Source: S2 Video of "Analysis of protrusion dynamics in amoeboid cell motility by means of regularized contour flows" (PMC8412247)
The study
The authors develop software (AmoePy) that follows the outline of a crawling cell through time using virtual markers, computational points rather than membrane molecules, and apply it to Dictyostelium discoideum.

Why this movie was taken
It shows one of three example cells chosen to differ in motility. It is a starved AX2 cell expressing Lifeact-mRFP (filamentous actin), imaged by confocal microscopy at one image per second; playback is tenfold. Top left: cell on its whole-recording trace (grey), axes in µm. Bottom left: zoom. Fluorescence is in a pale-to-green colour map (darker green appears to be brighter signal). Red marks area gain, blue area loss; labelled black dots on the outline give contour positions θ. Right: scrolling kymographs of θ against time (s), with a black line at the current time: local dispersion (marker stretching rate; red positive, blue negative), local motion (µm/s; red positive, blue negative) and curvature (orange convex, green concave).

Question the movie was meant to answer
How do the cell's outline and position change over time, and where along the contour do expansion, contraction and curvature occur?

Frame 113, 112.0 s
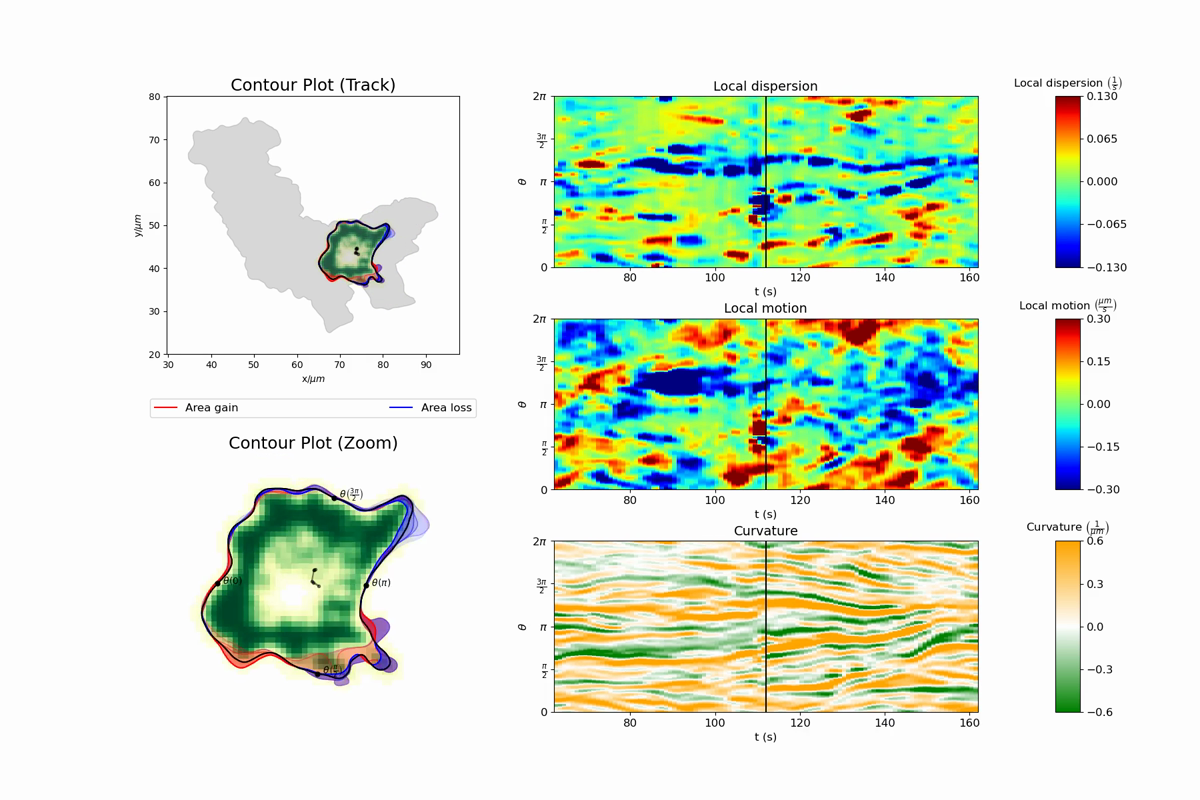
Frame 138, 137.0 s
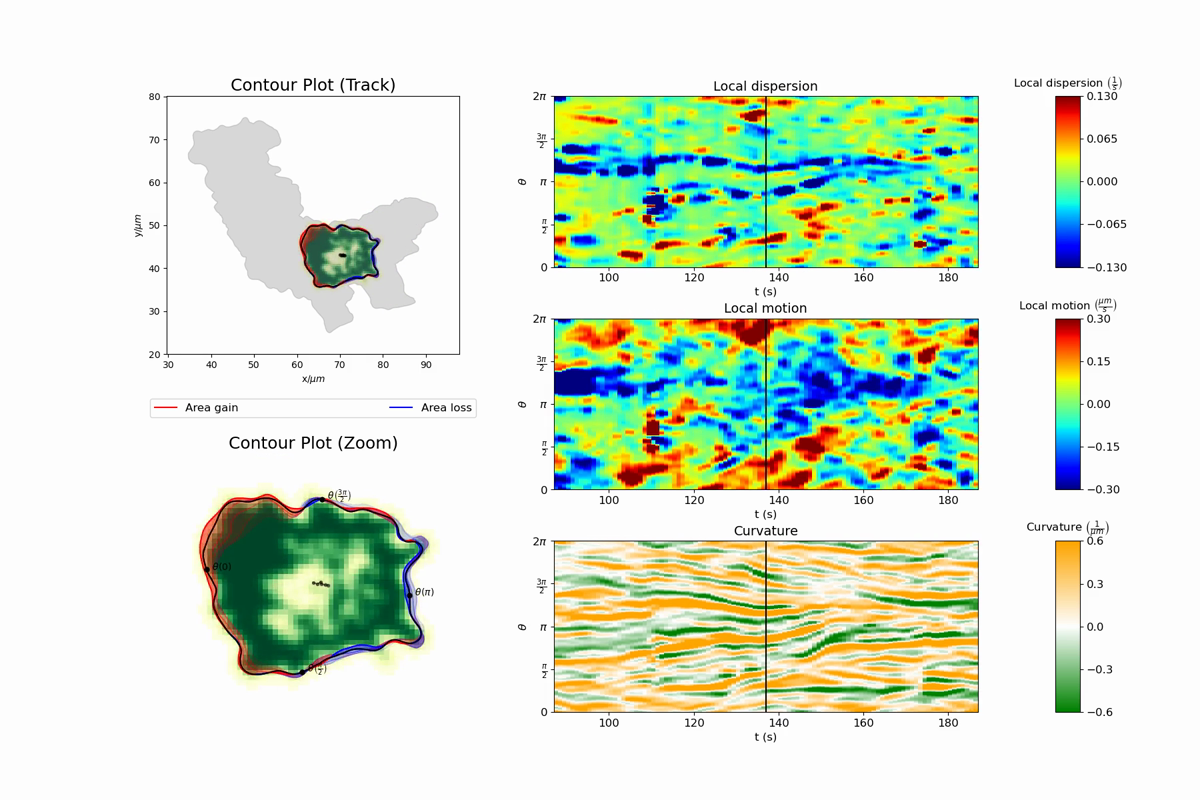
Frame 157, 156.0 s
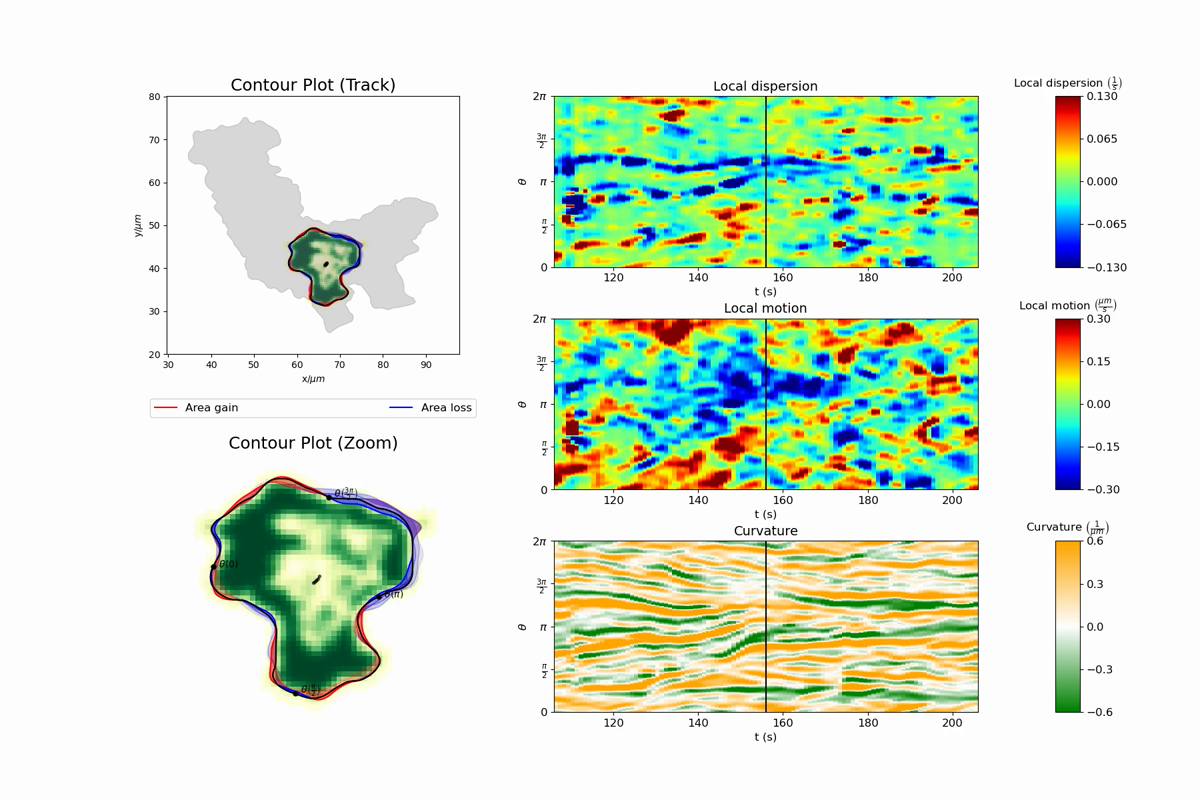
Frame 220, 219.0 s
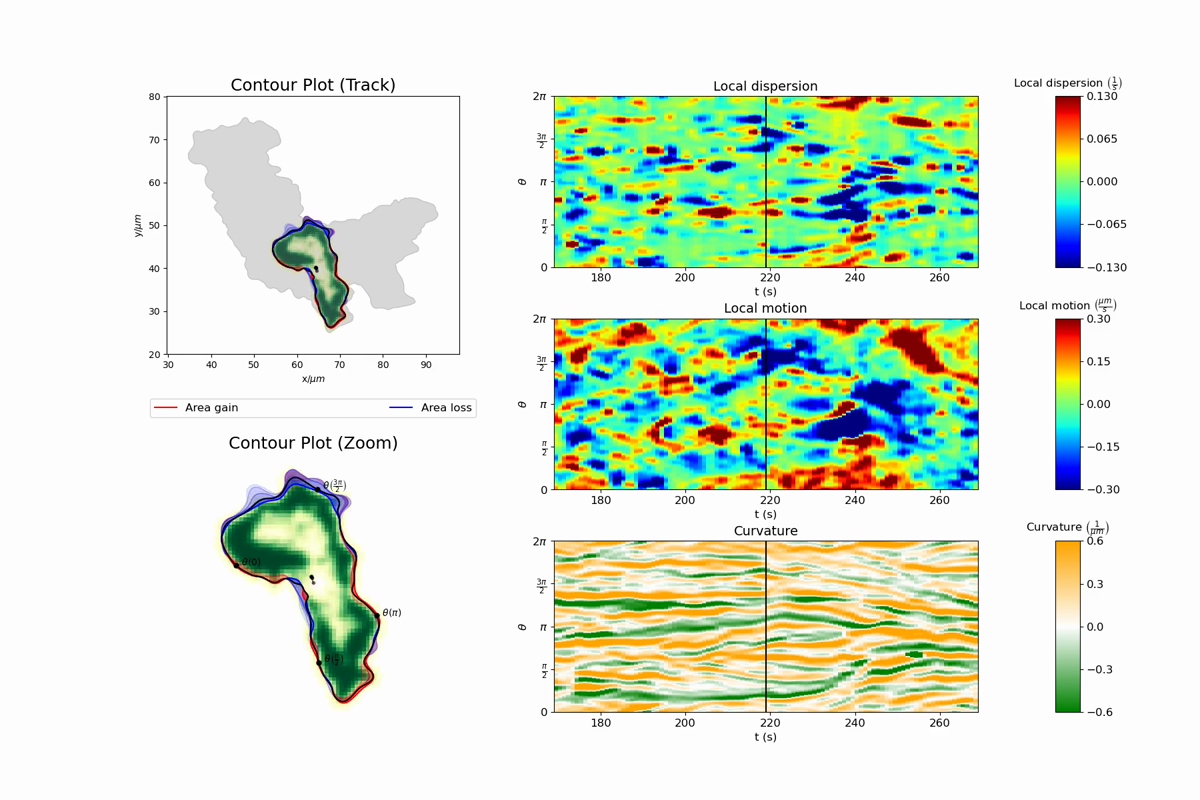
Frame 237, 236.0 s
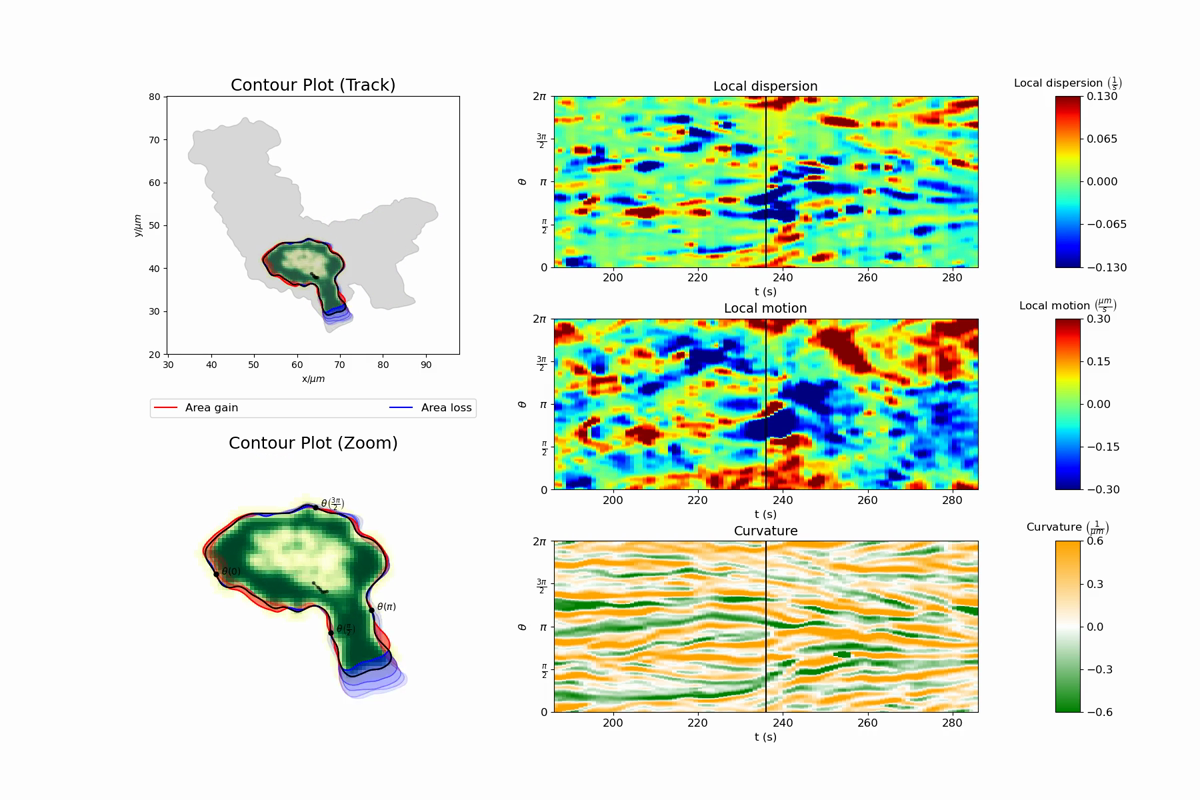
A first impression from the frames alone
A collapsed arm tends to leave its site as the next rear, with a new front roughly opposite. Seen: after the arm collapse at 83-97 s, compression and retraction remain near that site for about a minute while the front forms around θ = 0 to π/2. After the arm between π/2 and π collapses at 231-242 s, that side stays compressive and retracting until roughly 340 s, and the longest-lived front sits opposite, between 3π/2 and 2π. After the π/2 tail collapse at 366-383 s, the front again persists opposite. Inference: collapse may write a rear state, perhaps lasting myosin II enrichment, high cortical tension or lost Ras excitability, so losing a contest actively sets the next direction. The exception is instructive: the π/2 pseudopod at 145-150 s arises off this axis, and the front was already recovering at 360 s before the third collapse finished.

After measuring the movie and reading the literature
Withdrawn amoeba arm sometimes becomes the next rear
In one crawling amoeba, three of five strong withdrawals on its leading side left that spot acting as the trailing end for a minute or more, but the other two spots pushed out again within 20 seconds, so these few events do not show that withdrawing an arm sets the next direction.

A crawling Dictyostelium cell that turns often grows two arms and pulls one in. The first reader noticed that three withdrawn arms left their site as the next rear, with the front about opposite, and suggested that collapse writes a rear state. That mechanism is untested: the movie shows only actin and outline, with no myosin or Ras marker and no perturbation.

The three cases are real. I rebuilt the complete kymographs. After the collapse at 83-97 s the site kept retracting to about 187 s, after 231-242 s to about 332 s, and after 366-383 s weakly to 473 s, with the front 118-177° away. The centroid path shows matching turns.

The rule holds for three of five. An automatic search found ten strong retractions, nine with a preceding window, five on the then-front side. Three are the reader's. The other two do the opposite: the upper edge withdrawn at 213-232 s became the main front within 18 s, and the large upper withdrawal at 343-367 s re-protruded at once.

Order is mixed. Before the first arm fell the cell was stretched between two lobes with the net front already 107° from the arm. The far lobe was gaining area before the second collapse, but the net front was then still near the arm, and before the third it was at the tail.

Does this need extra memory? Surrogate kymographs with the same values and nearly the same linear correlations gave the same later retraction (-0.032 against -0.031 µm/s real) and a similarly opposed front (115° against 125°), inside the 5-95% range, also for front-side events alone. One measurement goes against me: six large retractions began nearer the front (79° away) than surrogates allow (84-152°), so the switch around large collapses is somewhat sharper than linear persistence. Front-side sites also re-protruded within 60 s less often than surrogates (0.40 against 0.58), within range. Five events cannot settle it.

The other movies do not repeat it. The persistent cell has no front-side collapse among 12; the stationary cell's two leave nearly still membrane.

The source paper plots this cell's kymographs but, in the passages I read, does not analyse collapses; one S13 page possibly showing this cell was not opened. The nearest work, PMC7877599, followed 98 competing fronts, saw Ras and Rap1 loss then myosin gain in retracting pseudopods, and measured an axis forgotten with a half-time of 88 s. What remains is an alignment to the collapsed site, three of five in one cell. I judge it a selected view of ordinary polarity persistence.

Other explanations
(1) Collapse writes a lasting rear state that sets direction (about 12%). For: 3 of 5 events; sharper switch than surrogates around large collapses. Against: 2 of 5 re-protrude quickly; aftermath no stronger than surrogates; competing lobe seen before arms 1 and 2 fall. Mechanism untested.
(2) Display or coordinate artefact (about 3% for the three cases). Contour errors occur, about 110-112 s here and 474 s in S3. Against: the lab-frame path gives the same turns.
(3) Area and first-harmonic geometry: retraction on one side goes with protrusion elsewhere. Contributes to the leading explanation; surrogates reproduce the opposite front.
(4) Adhesion of the arm, then release (about 10%). Not testable here.

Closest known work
PMC7877599 (opened in passages; van Haastert 2021, Dictyostelium): nearest. 98 de novo pseudopods making a second front; one competing front is finally retracted; in retracting pseudopods Ras-GTP and Rap1-GTP fall and myosin filaments rise; new axis half-time 26 s, old axis forgotten with half-time 88 s; rear myosin inhibits pseudopods. Same: competing fronts, withdrawn loser, minute-scale polarity, same candidate molecules. Differs: memory is credited to front activity, and the passages I read do not align the aftermath to the retracted site. Left as new: only that alignment, with 3 of 5 in one cell.
PMC7465517 (opened in passages): review; contractile cortex suppresses new protrusions.
PMC8595366 (opened in passages): neutrophil-like cells; myosin II makes the rear refractory, by optogenetics, not spontaneous arms.
PMC10553818 (not opened, abstract): local negative feedback at the leading edge.
PMC3310873 (not opened, abstract): excitable cortex and memory model.

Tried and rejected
First contour extraction failed on unclosed outlines and was replaced. First surrogate run gave no output and was rerun with fewer iterations. The detector does find the reader's three events, so its two counterexamples count. Time reversal in this movie gave front 111° and site -0.021 against 125° and -0.031 forward: a small difference in the reader's direction, not tested for significance. S3 after 465 s was excluded for a contour error. Not done: myosin or Ras imaging, mutants, pooling over the 24 supplementary cells.

